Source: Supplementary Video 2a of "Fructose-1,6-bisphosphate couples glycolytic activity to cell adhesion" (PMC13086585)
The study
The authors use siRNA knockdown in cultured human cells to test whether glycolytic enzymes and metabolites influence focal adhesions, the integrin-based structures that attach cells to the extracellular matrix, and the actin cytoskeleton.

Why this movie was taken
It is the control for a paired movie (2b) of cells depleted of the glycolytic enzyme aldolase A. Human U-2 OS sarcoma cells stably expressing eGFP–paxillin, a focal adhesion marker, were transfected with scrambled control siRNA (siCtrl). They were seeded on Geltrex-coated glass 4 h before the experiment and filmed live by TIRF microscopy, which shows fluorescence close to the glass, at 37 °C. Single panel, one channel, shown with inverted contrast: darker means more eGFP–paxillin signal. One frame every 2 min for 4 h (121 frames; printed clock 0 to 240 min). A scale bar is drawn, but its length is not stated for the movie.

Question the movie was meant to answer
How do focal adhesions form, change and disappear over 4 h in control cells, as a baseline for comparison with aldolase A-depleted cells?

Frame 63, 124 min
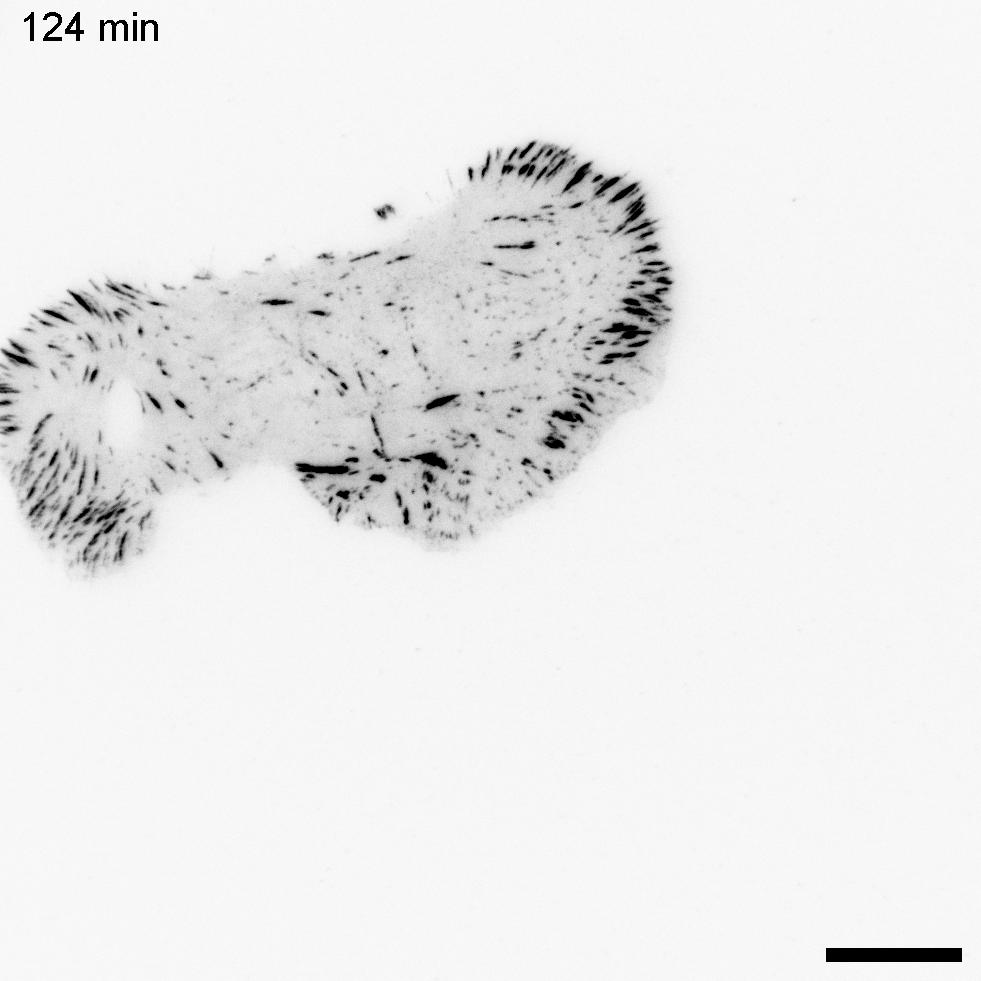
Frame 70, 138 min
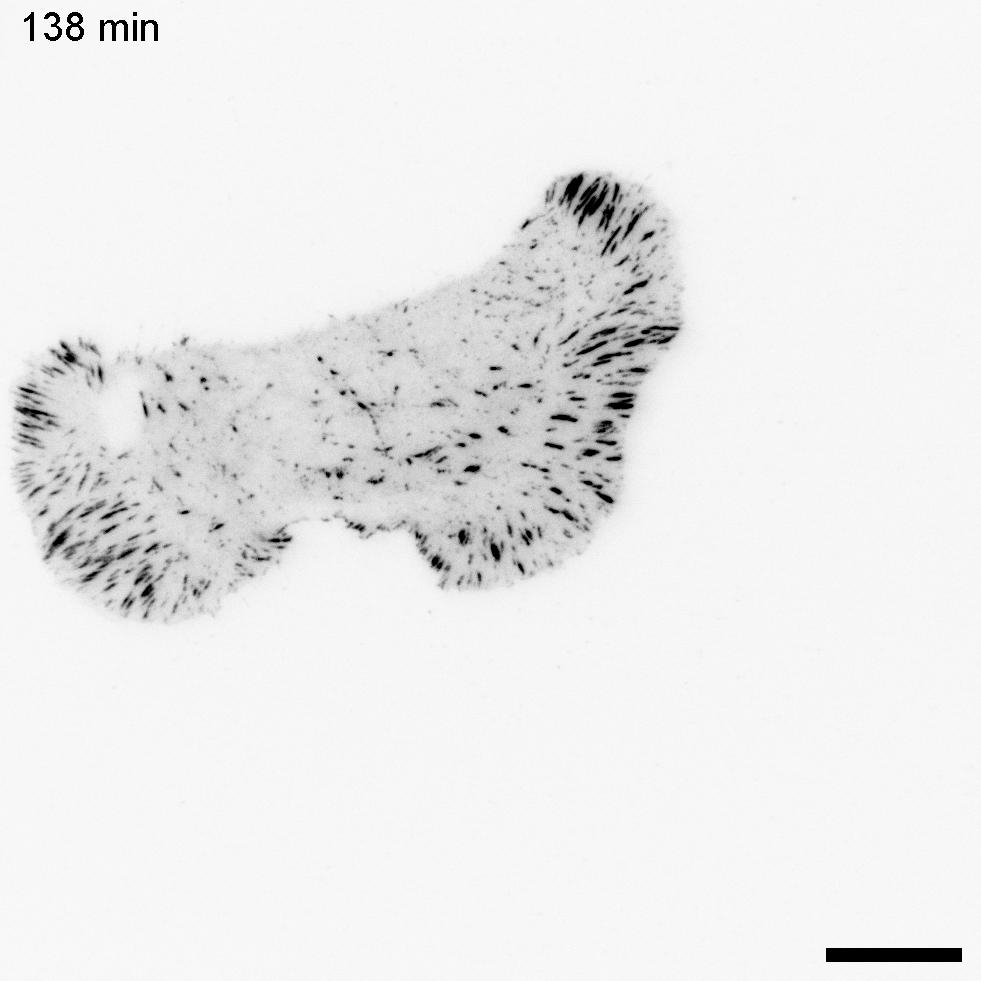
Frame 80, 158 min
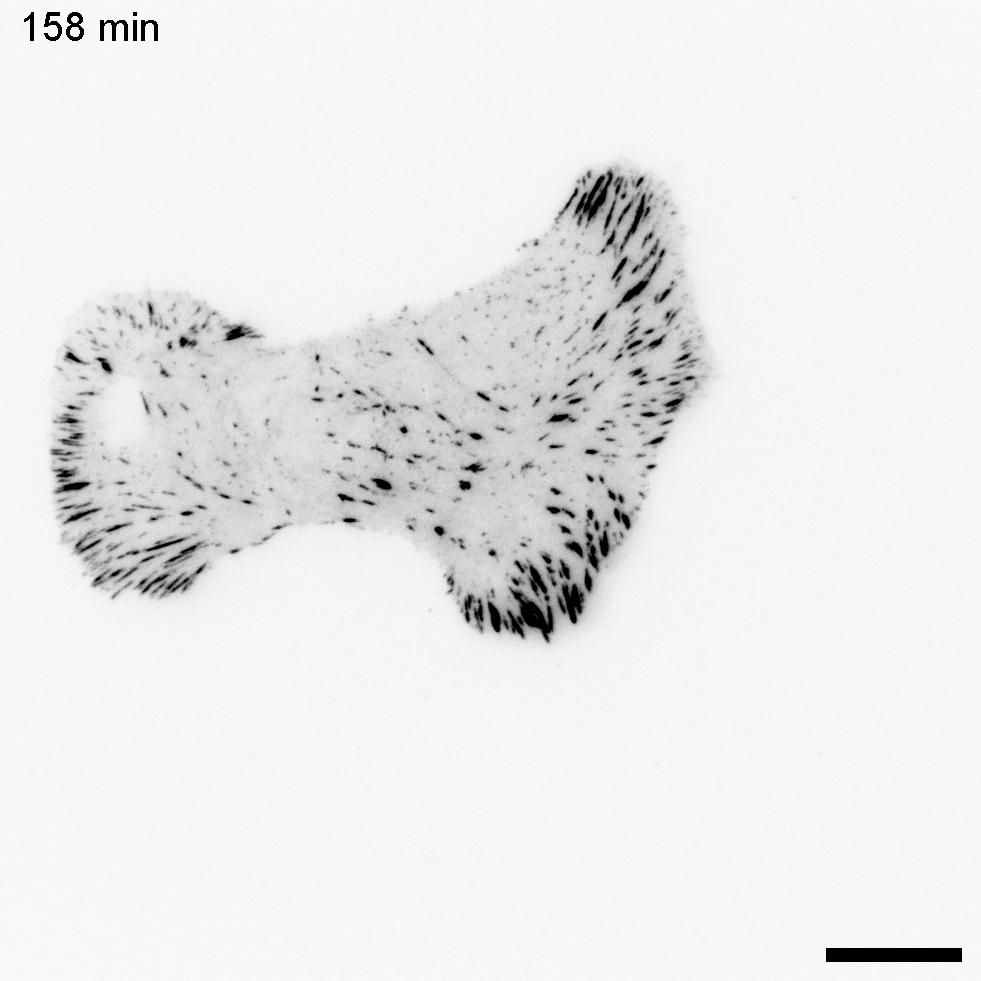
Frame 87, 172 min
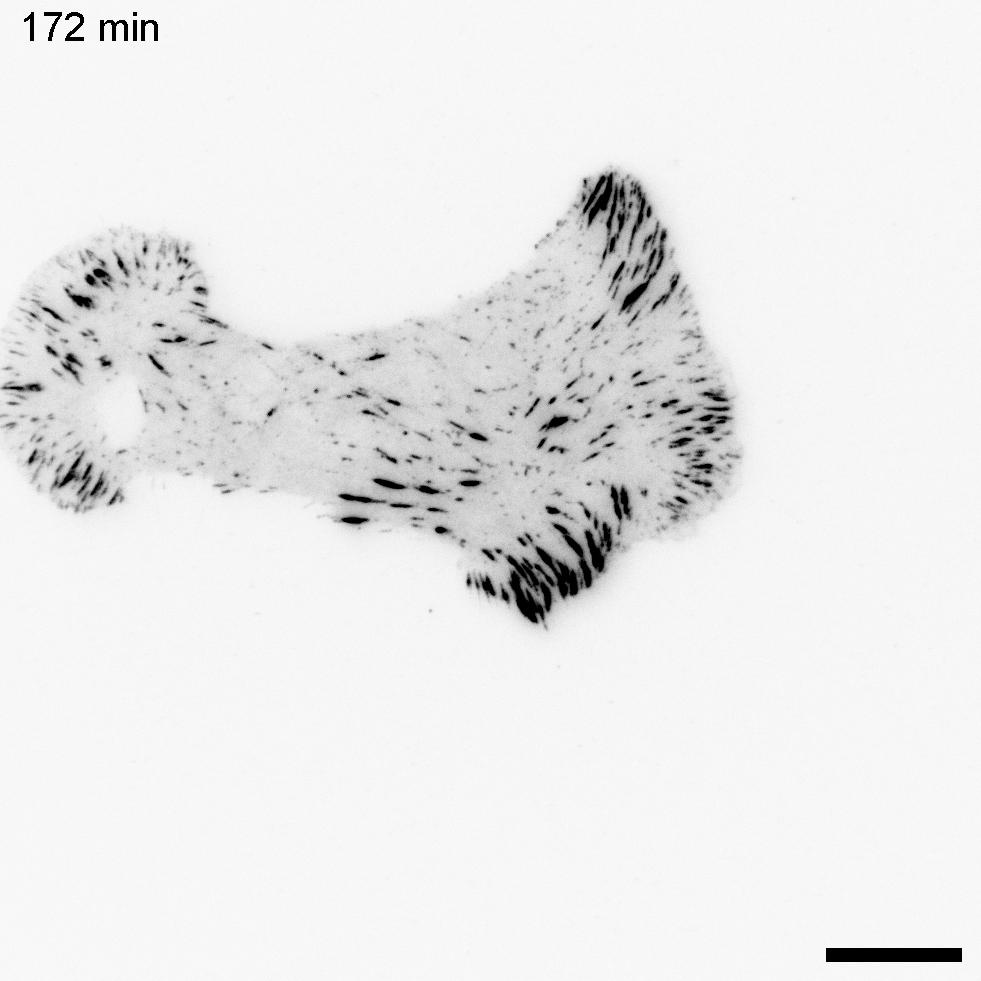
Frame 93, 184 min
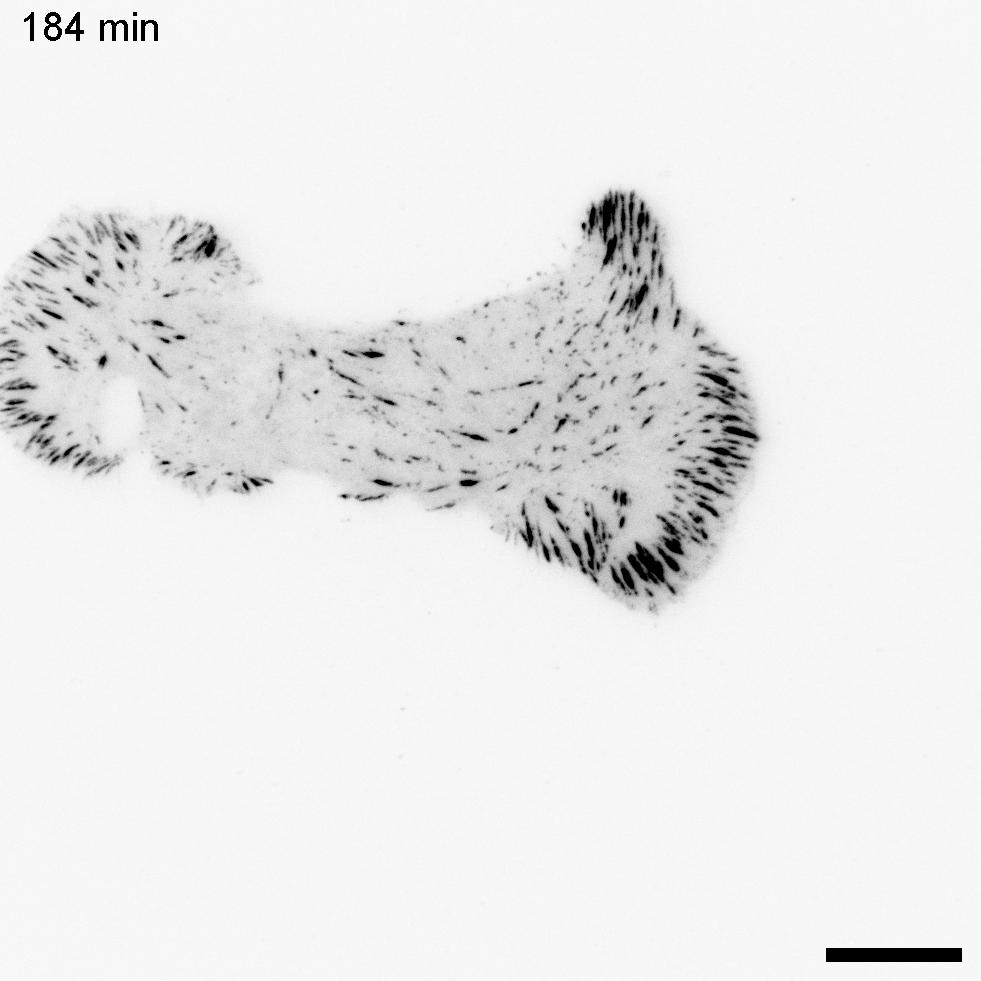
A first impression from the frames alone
Protrusion repeatedly travels around the old front in the same direction, with retraction following. Seen: protrusion begins on the upper lobe's upper flank at about 102-108 min, moves to the concave edge below it from 114 min, then to the lower margin by 124-138 min as the upper flank withdraws. From about 148 min protrusion again starts at the outer margin, reaches the space above the lower lobe at 162-184 min and the body side of the lower corner at 192-206 min. The upper lobe and outer cleft retract behind it. The shoulder fan from 214 min also spreads into the cleft below. Inference: apparently erratic polarity switching may include a slow lateral wave of protrusion, adhesion and contraction lasting roughly an hour. Lateral protrusion waves are known in other cells, usually faster, so the slow pace and adhesion cycle merit measurement. Movement during 66-96 min does not follow this sequence clearly.

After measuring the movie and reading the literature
Cell edge protrusion creeps sideways, then reverses handedness
In one control cancer cell, outward growth of the edge crept clockwise along one side for about an hour and a half with a retraction behind it, but it travelled the opposite way at other times and places, so it looks like ordinary sideways spreading rather than a repeating one-way wave.

Three things limit this result. The coherent stretch comes from 1 of 1 cell and was chosen after viewing; a null corrected for that choice was not run; and a travelling adhesion band, which the proposed wave of protrusion and adhesion needs, was tested and not found.

A crawling cell extends thin sheets, anchors them with focal adhesions and pulls older parts back. The first reader suggested that extension repeatedly circles the old front in one direction.

Part of this is seen. From about 145 to 240 min the old front shows two protrusion ridges and one retraction ridge, all clockwise. Protrusion moves from the outer margin at 150 min to the lower corner by 210 min, at about 1 um/min if the bar is 25 um. Retraction follows at 194-236 min, and a new upper fan spreads into the cleft, though it also widens the other way. The direction index is about six or more null standard deviations from zero for five centres and for arc mapping. Adhesions in a front box barely move over 4 min, so the front is not simply swinging.

Repeated travel in the same direction is not supported. Of 12 clearly drifting protrusion patches in three cells, 6 run clockwise and 6 counter-clockwise; in this cell the split is 4 to 2. The same front arc scores negative at 70-168 min, and the body side runs counter-clockwise while the front runs clockwise, leaving no net handedness. The claimed first passage starts as two separate fans that join by frame 62. Nearest-point matching of the whole contour shows only weak bias. Under two cycles are seen, so no period can be given. Adhesions build up locally about 32 min after protrusion.

In the two other scorable movies, one control and one aldolase-depleted cell, fans also creep along the edge, counter-clockwise or both ways. The PFK-depleted movie could not be scored. Three cells cannot address treatment.

I favour ordinary lateral spreading of lamellipodia, perhaps as part of the cell reorienting. The cause is untested, since no signal reports Rac, Rho, actin or force.

Fig. 4, Fig. 5, Extended Data Fig. 6 and the passages read do not report edge travel; Supplementary Fig. 1 and most of the review file were not read. The nearest paper opened, PMC3914813, already describes lateral travelling and splitting protrusions. What is left is a slow example in one U-2 OS cell.

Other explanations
1. A slow self-sustained wave of fixed handedness, period near one hour: about 8%. For: two clockwise protrusion ridges with a retraction between them. Against: 6:6 patch directions over 3 cells, reversal on the same arc, opposite travel on the body side, two origins in the first passage, under two cycles.
2. Whole-cell reorientation towards the lower side, both flanks sweeping that way: about 15%, compatible with the favoured reading. For: front clockwise and body side counter-clockwise at 138-238 min. Against: a new upper fan grows from 214 min.
3. Rotation, drift or mapping artefact: under 2% for 145-240 min. Adhesions in a front box shift under 1 px per 4 min at five times sampled; five centres and arc mapping agree. The polar map is unreliable at about 62-118 min, when its centre lies at or outside the edge.
4. Independent bursts that line up by chance: unlikely on the surrogates, but these assume a stationary Gaussian field, the window was chosen after viewing, and no null for the best of all scanned windows was run.

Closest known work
Nearest opened: PMC3914813. It says protrusions travelling along the cell perimeter have been observed, and cites lateral waves in a variety of spreading cells (Doebereiner 2006) and bulges splitting and travelling laterally in different directions (Machacek and Danuser). Same: lateral travel, splitting, both directions. Left as new: a U-2 OS example, about 40-60 min per passage against the roughly 10-min transient-lamellipodium cycle given there, with paxillin visible.
PMC7380942 (opened passages): RhoA/Rac1 waves from front to rear with oscillating protrusion; a possible mechanism, different direction and readout.
PMC3305346 (abstract): curvature waves in Dictyostelium at about 35 um/min without surface contact; far faster.
PMC8942371 (abstract): Rac1/RhoA timing in protrusion-retraction cycles.
PMC4179493 (abstract): RCC2 and coronin-1C focus Rac1 in one protrusion.
PMC3542403 (review of travelling actin waves) was not in the collection. Papers on fibroblast turning by lamellipod pivoting were searched for and not found, so slow lateral travel may already be in print there.

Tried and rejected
Early mask thresholds were too loose or leaked into the left-lobe hole; one script returned nothing. Whole-contour direction test in the main movie: nothing. Travelling paxillin band: not found. Polar map at 62-118 min discarded. siPFK 1b not scored: mask area jumps 40%. Period not estimated. Not run: a null for the best of all scanned windows, and replication in more control cells (only one other is supplied).

